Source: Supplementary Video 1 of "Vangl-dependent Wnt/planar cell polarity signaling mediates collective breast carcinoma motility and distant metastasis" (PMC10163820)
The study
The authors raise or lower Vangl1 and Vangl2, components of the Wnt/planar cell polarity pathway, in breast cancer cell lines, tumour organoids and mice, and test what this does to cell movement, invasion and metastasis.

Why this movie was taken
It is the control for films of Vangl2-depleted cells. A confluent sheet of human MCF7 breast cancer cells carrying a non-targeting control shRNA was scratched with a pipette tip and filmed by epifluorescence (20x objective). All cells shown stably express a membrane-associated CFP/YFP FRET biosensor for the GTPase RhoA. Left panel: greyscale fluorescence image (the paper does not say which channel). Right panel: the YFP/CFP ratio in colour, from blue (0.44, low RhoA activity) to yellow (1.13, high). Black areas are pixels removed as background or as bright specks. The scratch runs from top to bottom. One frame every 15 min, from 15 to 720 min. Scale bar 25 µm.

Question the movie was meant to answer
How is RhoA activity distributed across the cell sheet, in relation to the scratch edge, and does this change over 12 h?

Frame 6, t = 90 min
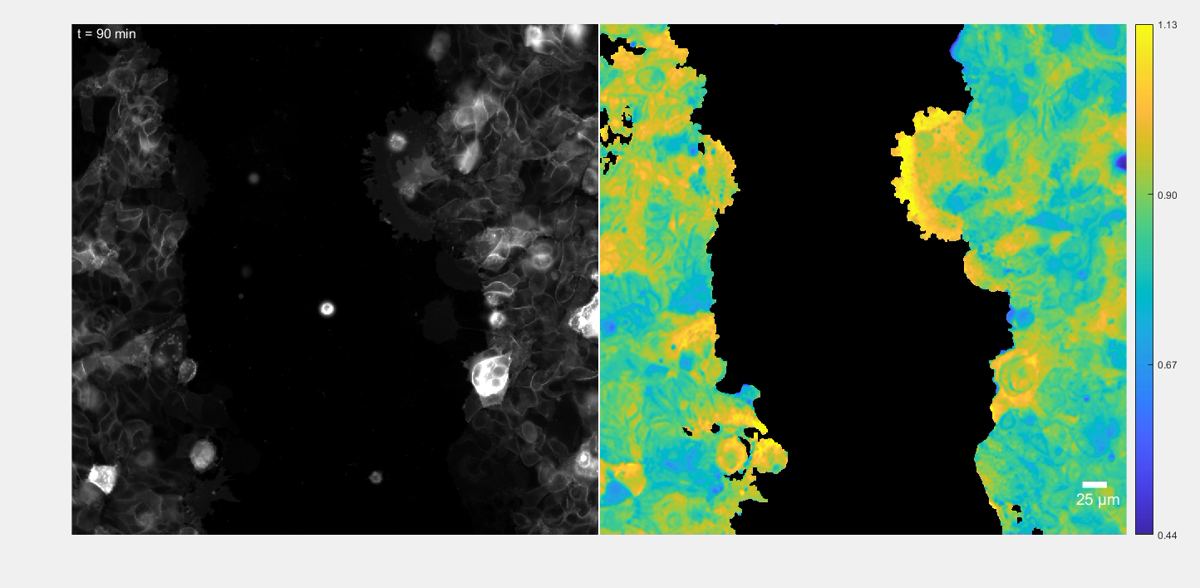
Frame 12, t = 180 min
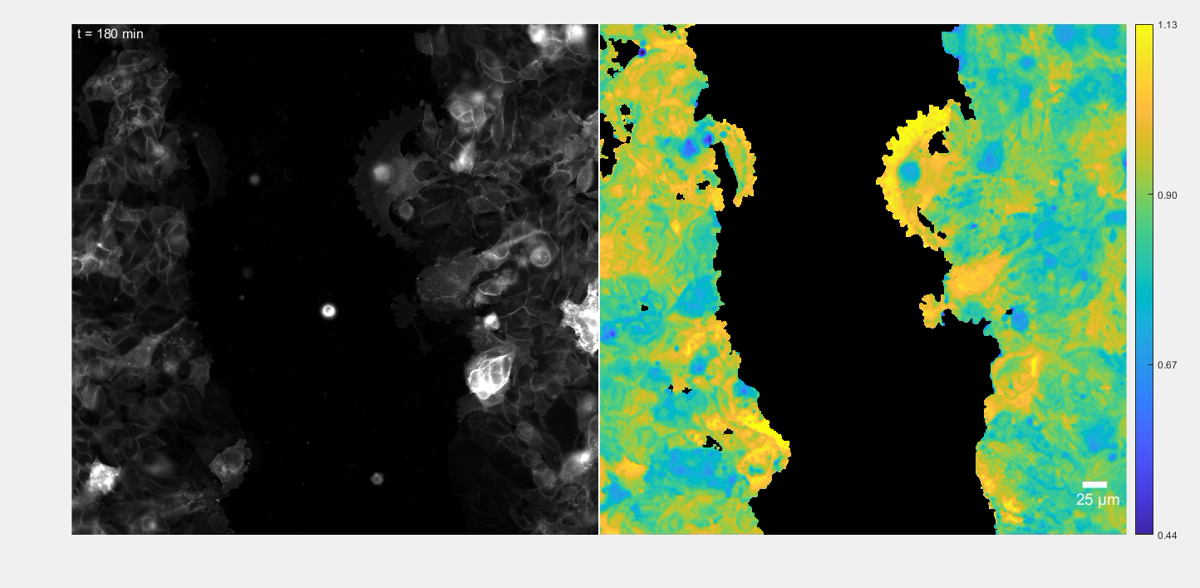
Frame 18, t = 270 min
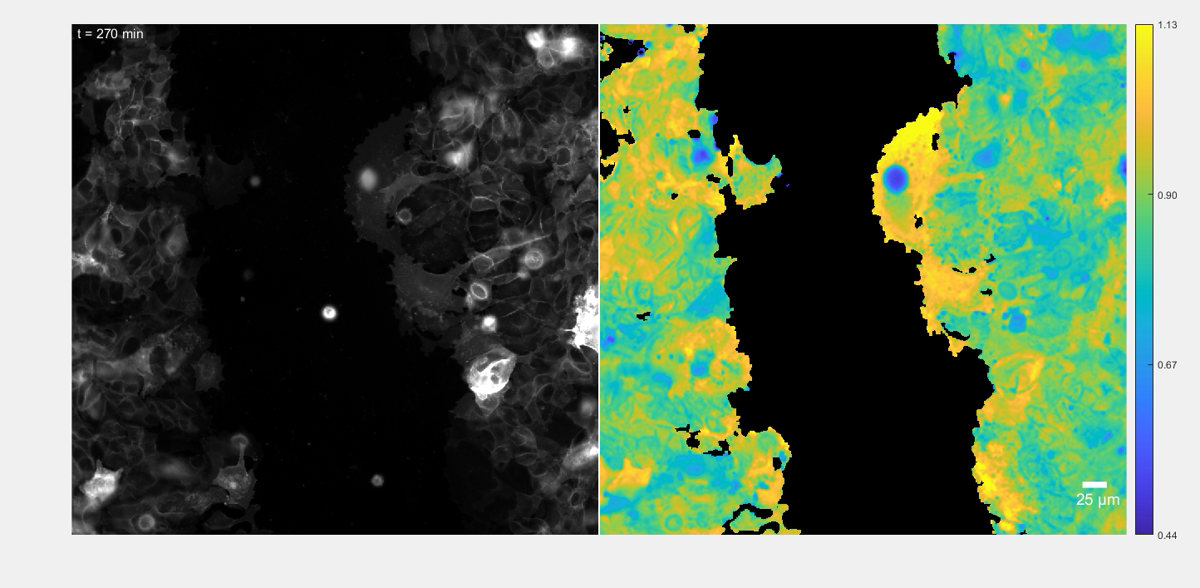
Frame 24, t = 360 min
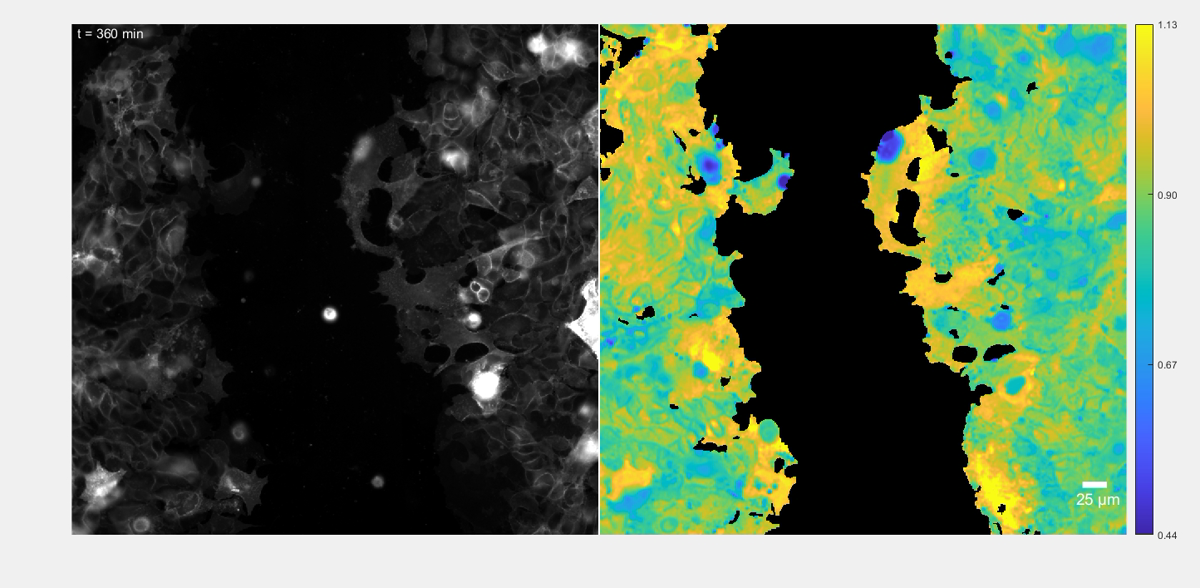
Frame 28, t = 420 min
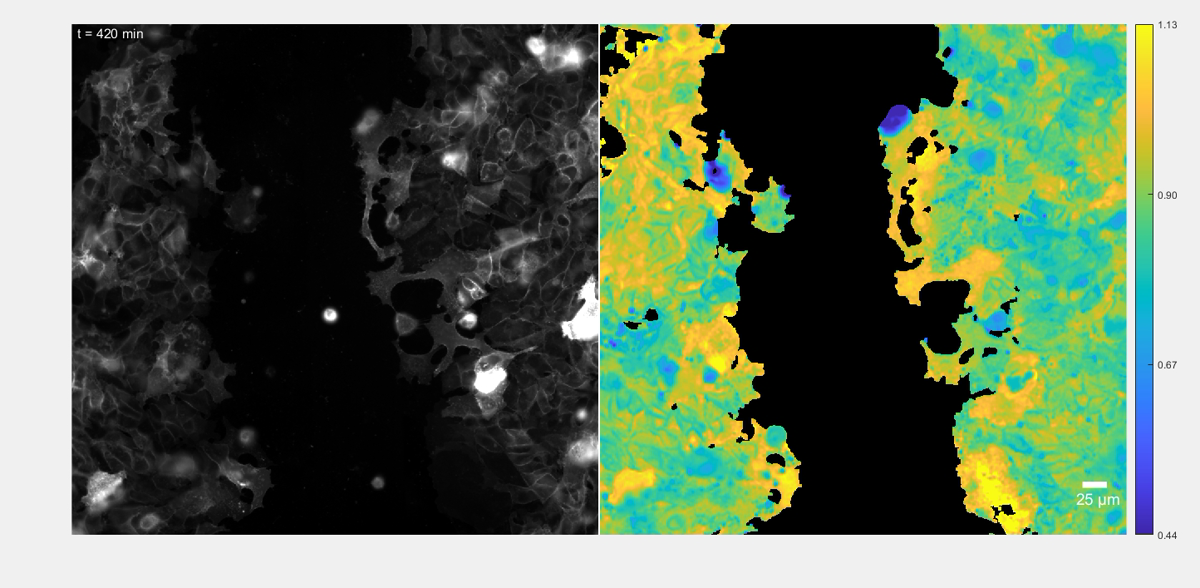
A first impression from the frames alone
A round body inside a spread leader loses its YFP/CFP ratio over hours while staying fluorescent and sliding along the margin. Seen: the body starts near the ratio of the lamella around it (about 0.94 at 90 min in my notes). It becomes a sharply bounded low-ratio disc by 135-180 min, reaches the bottom of the scale by about 360-420 min and stays there. It remains visible in greyscale, while the lamella around it stays high. It was already round while its ratio was high, so shape alone does not explain the fall. Known: MCF7 cells can internalise neighbours by entosis, a Rho/ROCK-dependent process. Internalised cells can later be acidified, and many YFPs lose brightness at low pH. Inference: the body could be an engulfed or dying cell whose YFP is quenched, so the lowest reading would be a death or pH signal rather than RhoA switching off. A dead cell stuck on top, or the leader's own thick cell body, would look similar in wide-field.

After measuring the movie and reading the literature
Rounded cell on leader loses its RhoA-sensor ratio
One bright, round cell lying on or inside a migrating leader cell loses about half of its RhoA-sensor colour ratio over roughly four hours while staying bright, which looks more like cell death or acid damage to the sensor than RhoA switching off, though the cause was not tested.

The tests that would decide the cause cannot be run on this file: separate CFP and YFP images, a z-stack, an acid probe and a death dye. What follows separates what is seen from what is inferred.

Seen, in one body. At the right-hand margin of the control scratch, a bright ball lies on a broad, thin leader cell. At 15-30 min it is blurred, above the sheet; by 45-105 min it is a structured ring, clearly a separate rounded cell. It stays inside the leader's outline for about five hours, travels roughly 68 um, then returns and ends at the free edge, elongated and two-lobed. Its ratio falls from 0.95 at 75 min to 0.51 at 270 min and stays at 0.45-0.51 to the end, while the surround stays near 0.94-1.03. The fall is almost linear, 0.13 per hour. Total greyscale hardly changes meanwhile and drops about a quarter only after 360 min. The reader's observation holds, with an earlier plateau.

How common is it? Under a strict test, gradual loss occurs in 1 of 44 bright unsaturated bodies here, 1 of 58 in shVangl2-1 and 6 of 59 in shVangl2-2. Most bright round bodies keep their ratio. Carriage by a leader was seen once.

Inferred. The ratio sinks far below the ordinary sheet and never recovers, which suits a failing sensor better than RhoA inactivation. If greyscale is one channel, the change is not reciprocal. But the channel is unstated; a CFP+YFP sum would fit reciprocal loss of FRET or sensor cleavage, and my noise test did not settle it. I favour a dying or dead cell. Enclosure is undecided: transport supports it; the high start, the edge ending, and the absence of a resolved vacuole do not. The gradual fall also sits awkwardly with the sharp pH drop reported in entosis.

Source paper. Fig. 5a shows the body at 6 and 12 h, and Fig. S7b includes it in the leader's area, both without comment. The FRET Methods give no dead-cell exclusion. Excluding low-ratio bodies hardly alters these films at 1 h, when the published tests were made, and narrows the 12 h control-shVangl2-2 gap from 0.147 to 0.126; with one film per line, that is only a caution.

Literature. Acidification of inner MCF7 cells, quenching in swallowed corpses and YFP's pH sensitivity are known. What is left is a single, clear example at a wound edge in which a RhoA colour scale probably shows something other than RhoA.

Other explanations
1) Dead or extruded cell stuck on the leader's surface, never enclosed: about 45% (a subset of the best explanation). For: defocused start; blurred bright bodies over the shVangl2-2 sheet also lose ratio. Against: long transport inside the leader outline, though surface transport could do this. 2) Real RhoA inactivation in a living rounded cell: about 15%. Against: far below the sheet's 1st percentile, no recovery or respreading. Not excluded because greyscale may be a channel sum. 3) Leader's own nucleus or thick cell body: about 4%. Against: separate high-contrast ball at 45-105 min, 5-7x brighter, distinct from a perinuclear-looking patch. 4) Optical or processing artefact: about 8%. Against: unsaturated, gradual, and 43 of 44 comparable bright bodies in the same film do not pass the same test. Gaussian smoothing explains the halo, not the fall; defocus may explain part of the texture loss. 5) Rising cyan autofluorescence in a dying cell: variant of the death explanation, not separable.

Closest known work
Nearest: PMC7822940 (opened in passages): keima ratio imaging of entosis including MCF7; pH stable around live inner cells, sharp drop with inner-cell death, death pH about 5.0 in MCF7. Same: cell line, ratio change in a possible inner cell. Differs: verified cell-in-cell structures and a pH probe; here enclosure is unproven and the fall gradual. Left as new: one example, at a scratch edge, seen with a RhoA FRET sensor and displayed as low RhoA. PMC5624876 (opened in passages): five entosis stages in adherent A431 and MCF7 (about 1, 7, 3, 3, >24 h), 1.5-2% of cells, with acidification; no FRET or wound edge passage seen. PMC11024195 (opened in passages): tandem reporter, eGFP quenches and mCherry persists in engulfed apoptotic cells; same principle, different cells. PMC2271053 (opened in passages): pH dependence of CFP-linker-YFP resides in YFP. PMC4091095 (opened, searched for FRET/biosensor): entosis actin dynamics; no RhoA FRET passage found. Abstract only: PMC4154796, CFP-YFP FRET lost on caspase cleavage of a designed linker; PMC5380344, RhoA FRET at the phagocytic cup, in the eater.

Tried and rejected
Pixel-noise correlation to identify the greyscale channel: weakly negative overall, near zero in the lamella in several frames; inconclusive. Global bleaching rejected: sheet median rises. Saturation rejected for this body, but several of the strongest loose-test cases are saturated: 2 of 5 control, 3 of 5 shVangl2-1, 5 of 16 shVangl2-2. Loose counts were cut to strict counts because of abrupt steps, tracker switches, saturation and falls shared with the surround. Bias in the paper's knockdown comparison: at 1 h, excluding low-ratio bodies (<0.62 plus 5 px margin) changes sheet means 0.866 to 0.866, 0.782 to 0.794, 0.770 to 0.776, so control stays clearly higher and the published 1 h tests are not undermined by this; at 12 h the control minus shVangl2-2 gap goes from 0.147 to 0.126. Removing a low tail always raises a mean. Search for vacuole or crescent nucleus: nothing decisive.

